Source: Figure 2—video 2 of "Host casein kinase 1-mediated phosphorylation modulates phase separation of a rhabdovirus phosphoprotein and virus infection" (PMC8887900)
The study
The authors work on barley yellow striate mosaic virus (BYSMV), a plant rhabdovirus. They study the physical state of its phosphoprotein (P) in plant cells and in the test tube, and ask whether phosphorylation by a host kinase matters for that state and for the virus.

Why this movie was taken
It belongs to the in vitro tests of P without other viral or plant components. There are no cells. Recombinant His-tagged GFP-P, purified from E. coli, is diluted in buffer at room temperature. The matching still figure used 15 µM protein in 150 mM NaCl; the movie is probably the same condition, but its caption does not say so. Green is GFP fused to P, so brightness reports where the protein is concentrated; the paper calls the round green bodies droplets. Single panel, confocal fluorescence. The printed clock runs from 0 to 3 min 18 s; about 200 distinct frames suggests roughly 1 s per frame, although the methods state 20 s for in vitro videos. Scale bar 20 µm.

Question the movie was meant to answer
How do the GFP-P bodies behave over time, alone and when near one another?

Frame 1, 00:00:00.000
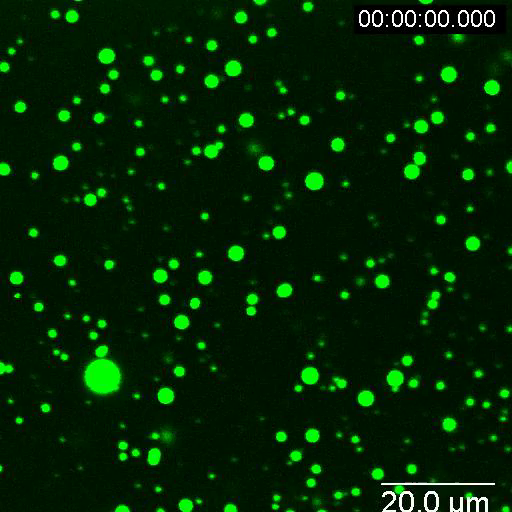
Rhabdovirus P is normally a go-between: it links the polymerase L to the nucleoprotein-coated RNA and keeps new N soluble. P proteins of this family self-associate and carry flexible, disordered stretches, so many weak contacts between molecules could hold them in a dense phase, as in other viral condensates. Here GFP-P is alone in buffer, without N, L, RNA or plant kinase, and protein made in E. coli probably lacks the plant-type phosphorylation. The test is whether P itself can demix, and whether the resulting bodies behave as liquid or as solid aggregates.

GFP-P has already separated into a concentrated phase and a dilute one: bright bodies sit in a nearly dark solution that keeps little protein. Most are round and about 1–3 µm across, with one of about 6 µm, as expected if surface tension shapes them; the blurred ones are probably out of focus. The size spread could come from earlier fusion or from unequal growth. Several bodies touch, including a pair that keeps a sharp neck, and a few are oblong, perhaps caught part-way through merging. A single frame cannot separate fusion from sticking or overlap in depth. If P is liquid, touching bodies should merge and become round again.

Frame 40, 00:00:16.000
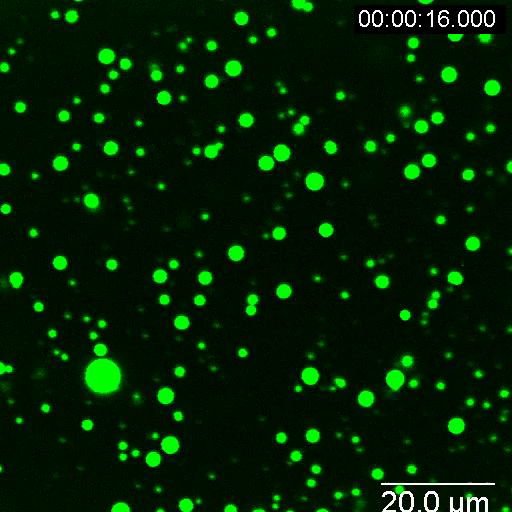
GFP-P bodies are merging and rounding up within seconds, as expected of liquid droplets whose surface tension pulls them into one sphere. In the upper left, a newly arrived droplet touches a smaller one at about 8 s, and by 10 s one nearly round droplet remains. The oblong body below the largest droplet has become round by about 6 s.

New droplets arrive as haze and sharpen in place, so they are probably settling through the buffer into the focal plane, where they add to the size and number seen. One 2.2 µm droplet left of centre widens to 2.7 µm after haze reaches it at 10 s, so it is probably taking in material from above. Many others barely move, perhaps because they rest on or stick to the glass.

Contact alone does not ensure merging. A small neighbour touches that left droplet at 2 s and again at 6 s, yet at 8 s the droplet is round and no larger than at the start. A settling droplet touches a neighbour at 10 s and then separates, and the necked pair persists. Those may lie at different depths or be held by the surface, but a slower, stiffer fraction of P is also possible.

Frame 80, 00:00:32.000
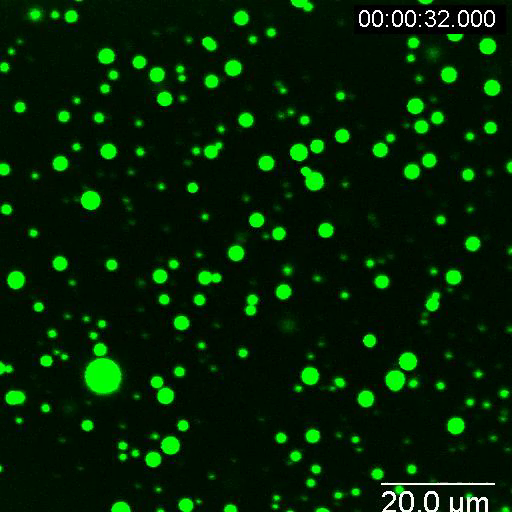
GFP-P droplets keep growing by coalescence, most relaxing within about 4–10 s like a viscous liquid. In the lower right, one droplet comes into focus, is elongated with a neighbour at 18–20 s and is round by 24 s. An upper-left pair that joins at 18 s is round by about 28 s. At the left edge, a newcomer joins a droplet that stays oblong at 26 s but is round by 32 s, while below it two droplets in contact at 28 s now form one oblong body. The droplet left of centre that was gaining material is round by 24 s and reaches 3.4 µm.

Some droplets are mobile: one near the right side travels about 5 µm in 8 s and joins the lower member of a close pair, so not all are pinned to the glass.

Merging remains selective. The necked pair near the centre persists, and a close pair above it separates, so those two were probably never fused. The small droplet beside the largest one neither merges nor visibly shrinks, so over these seconds growth owes more to fusion and settling than to ripening, in which P would diffuse from small droplets to large.

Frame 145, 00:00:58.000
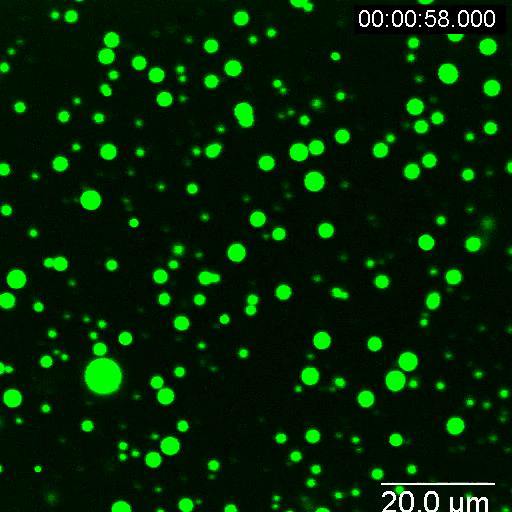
GFP-P still behaves as a viscous liquid, but its relaxation times span a wide range. Newcomers join one droplet just up and left of the necked pair at about 34 s, a larger one further above at about 32 s, and one in the upper right at about 38 s. The products, 3.2–3.7 µm across, lose their elongation with time constants of about 6–8 s and are nearly round 14–20 s after joining. The smaller body near the right side, joined before 32 s, is still oblong at 58 s. In a uniform liquid smaller bodies should relax faster, so glass contact or locally stiffer P is probably slowing it.

Fusion can also lag contact. Left of centre, a small droplet rests against a settled one, and the neck between them begins to fill only at about 56 s. A buffer film that drains slowly would explain such a delay, as would a difference in depth.

Encounters still come mainly from droplets arriving out of the buffer: one near the top centre drifts about 5 µm from 48 s, joins a neighbour by 54 s and is still elongated at 58 s.

The necked pair remains unmerged. The largest droplet and its small companion are unchanged, again giving no sign of ripening.

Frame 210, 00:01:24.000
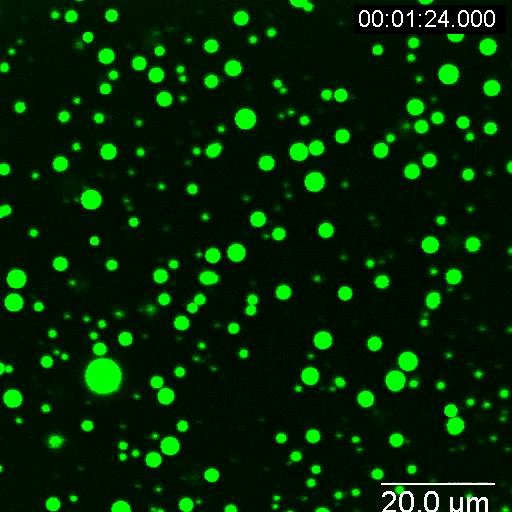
GFP-P still coalesces quickly after more than a minute, so the droplet population as a whole has not hardened. Near the top, right of centre, a newcomer joins a small droplet at about 74 s and the product is round by 78 s. Below and right of centre, another pair joins at about the same time and is also round by 78 s. The fusion caught at 58 s was round by about 66 s.

Relaxation stays uneven. The oblong body near the right side is still not round more than 50 s after joining, and one left of centre has lost its side knob but is still elliptical. Glass adhesion probably holds such bodies out of shape, though locally stiffer P remains possible.

Contact is also reversible: a touching pair in the upper left comes apart, with no clear enlargement of the member left behind. At the right edge, two mobile droplets drift past a neighbour without fusing with it. A thin film of buffer or a difference in depth could keep such neighbours apart. The largest droplet and its companion still show no ripening.

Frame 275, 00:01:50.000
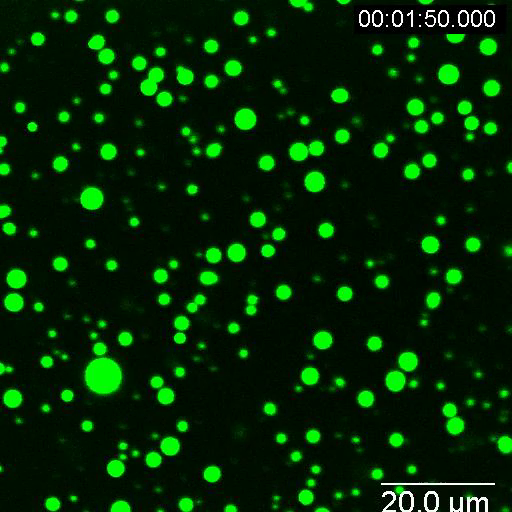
GFP-P droplets still fuse well after a minute and a half, and some unions now build from above the focal plane. Right of top centre, two neighbours stay apart until about 90 s. One then loses focus and returns as haze over the other at 96 s; the settled droplet elongates at 102 s, has grown from 2.5 to 2.8 µm and is only slightly oblong at 110 s. The large droplet at the left meets haze at its edge at 88 s and swells steadily from 3.7 to 4.1 µm while staying round, so it is probably absorbing a droplet from above. In the upper left, a newcomer merges with small settled droplets by 100 s but keeps a small knob. Nearby, two mobile droplets join while still moving, at about 90–92 s.

Supply from the buffer continues: near the bottom left, a 3 µm droplet drifts over 10 µm, briefly leaves focus and settles by about 104 s.

Contact is no guarantee of fusion. One upper-left arrival touches a neighbour at 96–98 s, comes off it, and has since kept a sharp boundary with a second one for about 10 s; the central necked pair persists. The two older oblong bodies remain unrounded, which fits pinning to glass or locally stiffer P; this view cannot decide. The largest droplet and its companion still show no ripening.

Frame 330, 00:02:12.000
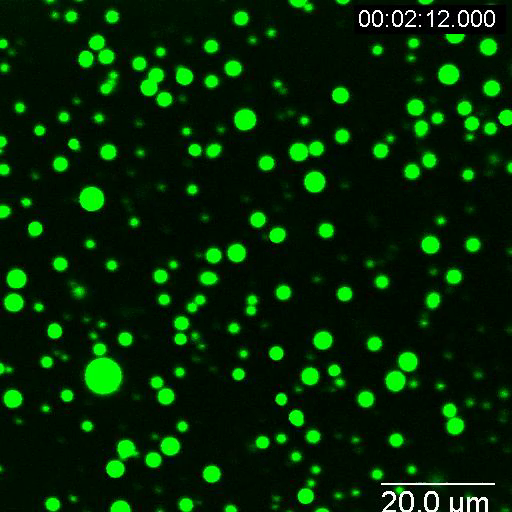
GFP-P is still liquid past two minutes, and the slow bodies mostly finish relaxing: the product right of top centre is now round, and the knobbed one in the upper left is nearly round with a trace of bulge. Their delay was slow flow, not arrest. The large left droplet has gone on swelling to about 4.4 µm without losing its round outline.

Mobile droplets continue to feed quick fusions. At the left, one drifts about 4.5 µm onto a smaller neighbour at 120 s, and the product is nearly round by 124–126 s. Another join, above and left of the largest droplet, begins at 118–120 s and is nearly round by 124 s. Near the centre, one moves up to its neighbour at 112 s, briefly loses focus and has merged by 120 s. In the lower left, a large arrival lands on several small settled droplets by 124 s. Its outline stays angular, with a small droplet showing at its edge at 132 s, so this plane cannot tell which were engulfed and which only covered.

The two older oblong bodies remain unrounded, consistent with pinning or locally stiffer P. The bounded upper-left pair has now resisted merging for about 30 s, and the necked pair persists. The largest droplet and its companion coexist unchanged, so growth still looks like fusion rather than ripening.

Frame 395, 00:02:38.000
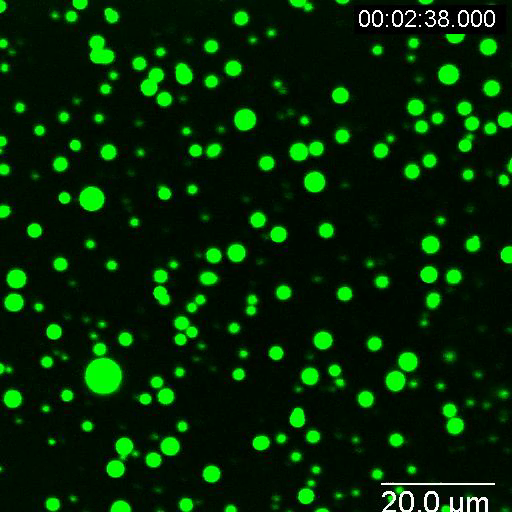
GFP-P droplets still join after two and a half minutes, but rounding is now markedly slower than before. Two of the three neighbouring droplets in the upper left coalesce by about 136 s, yet remain oblong at 158 s. Below centre, a small droplet drifts about 3 µm onto a larger one, merges by about 144 s and is still pear-shaped. Left of centre, an arrival fuses with a settled droplet by 148 s and the body stays two-lobed. One in the lower middle, joined at 134 s, needs about 24 s to become nearly round. Most earlier joins giving bodies of this size were nearly round within 2–12 s.

This is the first hint that P may be stiffening with age. Purified rabies virus P turns from liquid to gel, though over hours (PMC9767369). Stronger adhesion to the glass, or arrival beside droplets already stuck there, would give the same delay.

Encounters remain selective: a mobile droplet comes beside a large one at the lower right at about 148 s, then moves away and loses focus. A further arrival joins the nearly round upper-left product at 152–156 s and makes it oval again. In the lower left, small neighbours still show at the edge of the large arrival.

The bounded and necked pairs, the two old oblong bodies and the largest droplet with its companion persist, still without visible ripening.

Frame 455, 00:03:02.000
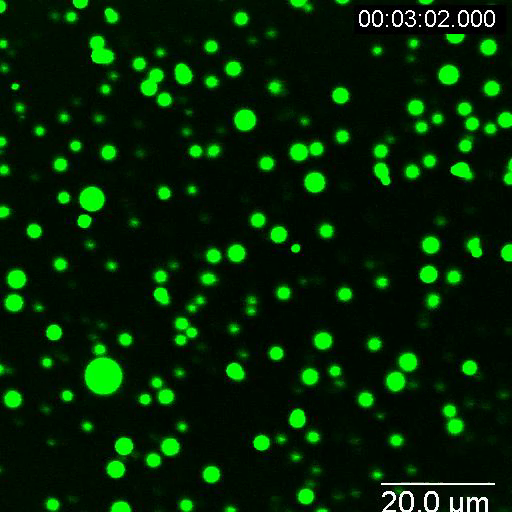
GFP-P remains fluid enough to coalesce after three minutes, but relaxation stays slow. Below centre, the pear-shaped product has filled out into an oval, and a two-lobed body left of centre has compacted into one ovoid. A droplet just below the middle takes in a newcomer at 172 s, shortens quickly at first and is still oval at 182 s. The upper-left product that gained material at 152–156 s keeps the same oval shape throughout.

Settling still drives encounters. On the right, new arrivals build a tailed body by 174 s, a lobed one by 176 s and an angular one by 180 s. Some of this material is already out of round while still moving: an elongated body shifts about 2 µm between 176 and 178 s before joining the angular one. Adhesion to the glass can hardly explain that shape, so stiffer P or a very recent join is more likely.

Contact still does not guarantee fusion: at the left, a droplet travels about 6 µm in 8 s, leaves one neighbour and stops beside a large droplet, still separate.

Many small settled droplets, including the largest droplet's companion, look dimmer and blurred; focus drift probably explains this, so it is not evidence of ripening, and it makes the old oblong bodies' rounder outlines unreliable. The bounded and necked pairs persist.

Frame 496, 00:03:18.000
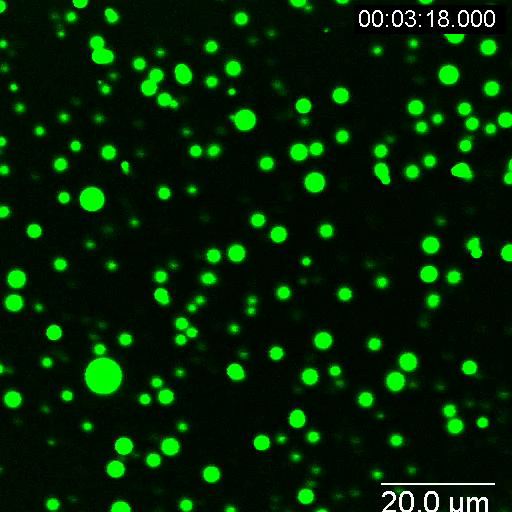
GFP-P still flows at the end, but slowly. The body below centre that joined at about 144 s is now nearly round, some 50 s later, so its delay was slow flow, not arrest. By contrast, the upper-left product that gained material at 152–156 s has stayed equally oval for 40 s. Two irregular bodies on the right have smoothed but not rounded; a third keeps its lobes. At the left, a small mobile body enters focus at 196 s already irregular, so misshapen P is not confined to droplets resting on the glass.

No new arrival clearly completes a fusion. Near the top, one drifts about 6 µm without merging. The droplet beside the large left one stayed close until about 190 s, then moved off and was lost from focus without enlarging it. Two small droplets now sit at the edges of larger ones, too recently to judge.

The bounded and necked pairs persist, and the largest droplet and its companion show no ripening. Over 3 min, GFP-P alone forms droplets that fuse and round, quickly at first and more slowly in the joins after about 130 s. Stiffening of P or stronger hold by the glass could cause the slowing. Neither molecular exchange nor the effect of phosphorylation is tested here.

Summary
Purified GFP-P has already demixed at 0 s into concentrated droplets in a dilute solution, so weak contacts between P molecules, with no other viral or plant component, are probably enough; a contribution of the tags is not tested. GFP-P of another plant rhabdovirus also forms droplets in vitro (PMC12366689). Droplets drift or settle out of the buffer onto others near the glass, some join, and surface tension rounds the product. The number in view stays near 150 while the area they cover grows about 1.6-fold by 160 s, as settling plus fusion would give. One left-hand droplet grows from about 2.2 to 3.4 µm by 32 s and to 4.4 µm by about 136 s, mostly with a round outline, probably fed from above.

Relaxation slows. Most joins followed before 125 s were nearly round within 2–12 s; none of the ten followed after 130 s was so within 20 s. The body below centre that joined at about 144 s is pear-shaped at 158 s and nearly round at 198 s, while an upper-left product stays oval from 156 s to the end. A few small settled bodies were slow from the start. The largest droplet stays about 6.4 µm, with no sign of ripening.

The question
Partly answered. Isolated bodies mostly stay round and keep their size. Neighbours may fuse and round up, fuse after a delay of nearly 30 s, fuse and remain misshapen, touch without fusing, or separate. Fusion and rounding show that at least much of the P is liquid. The persistent necked pair, and an upper-left pair bounded from about 100 s to the end, show that proximity is not enough.

The single plane cannot separate glass adhesion, depth differences and stiffer P. Droplet formation, molecular exchange and phosphorylation are not tested here; in the companion FRAP movie a bleached droplet centre refills for about 2 min but stays darker than its surroundings. Mobile droplets step about 1 µm between frames, as Brownian motion in water predicts over 2 s rather than 20 s, so the printed clock is credible.

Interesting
1. Late joins round slowly or not at all. P could be stiffening: purified rabies P droplets lose exchange between 1 h and 3 h (PMC9767369), far slower than this, though the age of these droplets at 0 s is unknown. Small droplets could instead be pinned on landing. Several small bodies still moving after 160 s are out of round, while none of that kind was before 90 s, which favours stiffening, although recent joins could look the same. The slowing is clear, the cause is not. Compare trapped-droplet fusion and FRAP at several ages, on passivated and bare glass.

2. Some close pairs resist merging for over a minute while others fuse in seconds. A charged or crowded droplet surface could hold a buffer film between them, though a depth offset is equally possible. I am sure they persist, unsure they touch. Use z-stacks, two-colour mixing and a salt series.

3. Small settled droplets dim from about 100 s and more clearly after 160 s, while large ones keep their width and some new small arrivals stay bright. Focus drift is most likely, since small bodies lie closer to the glass; bleaching or slow dissolution could contribute. Confidence in dissolution is low, as large droplets do not gain what small ones lose. Track whole-droplet volume in z-stacks at fixed focus, with reduced illumination as a bleaching control.

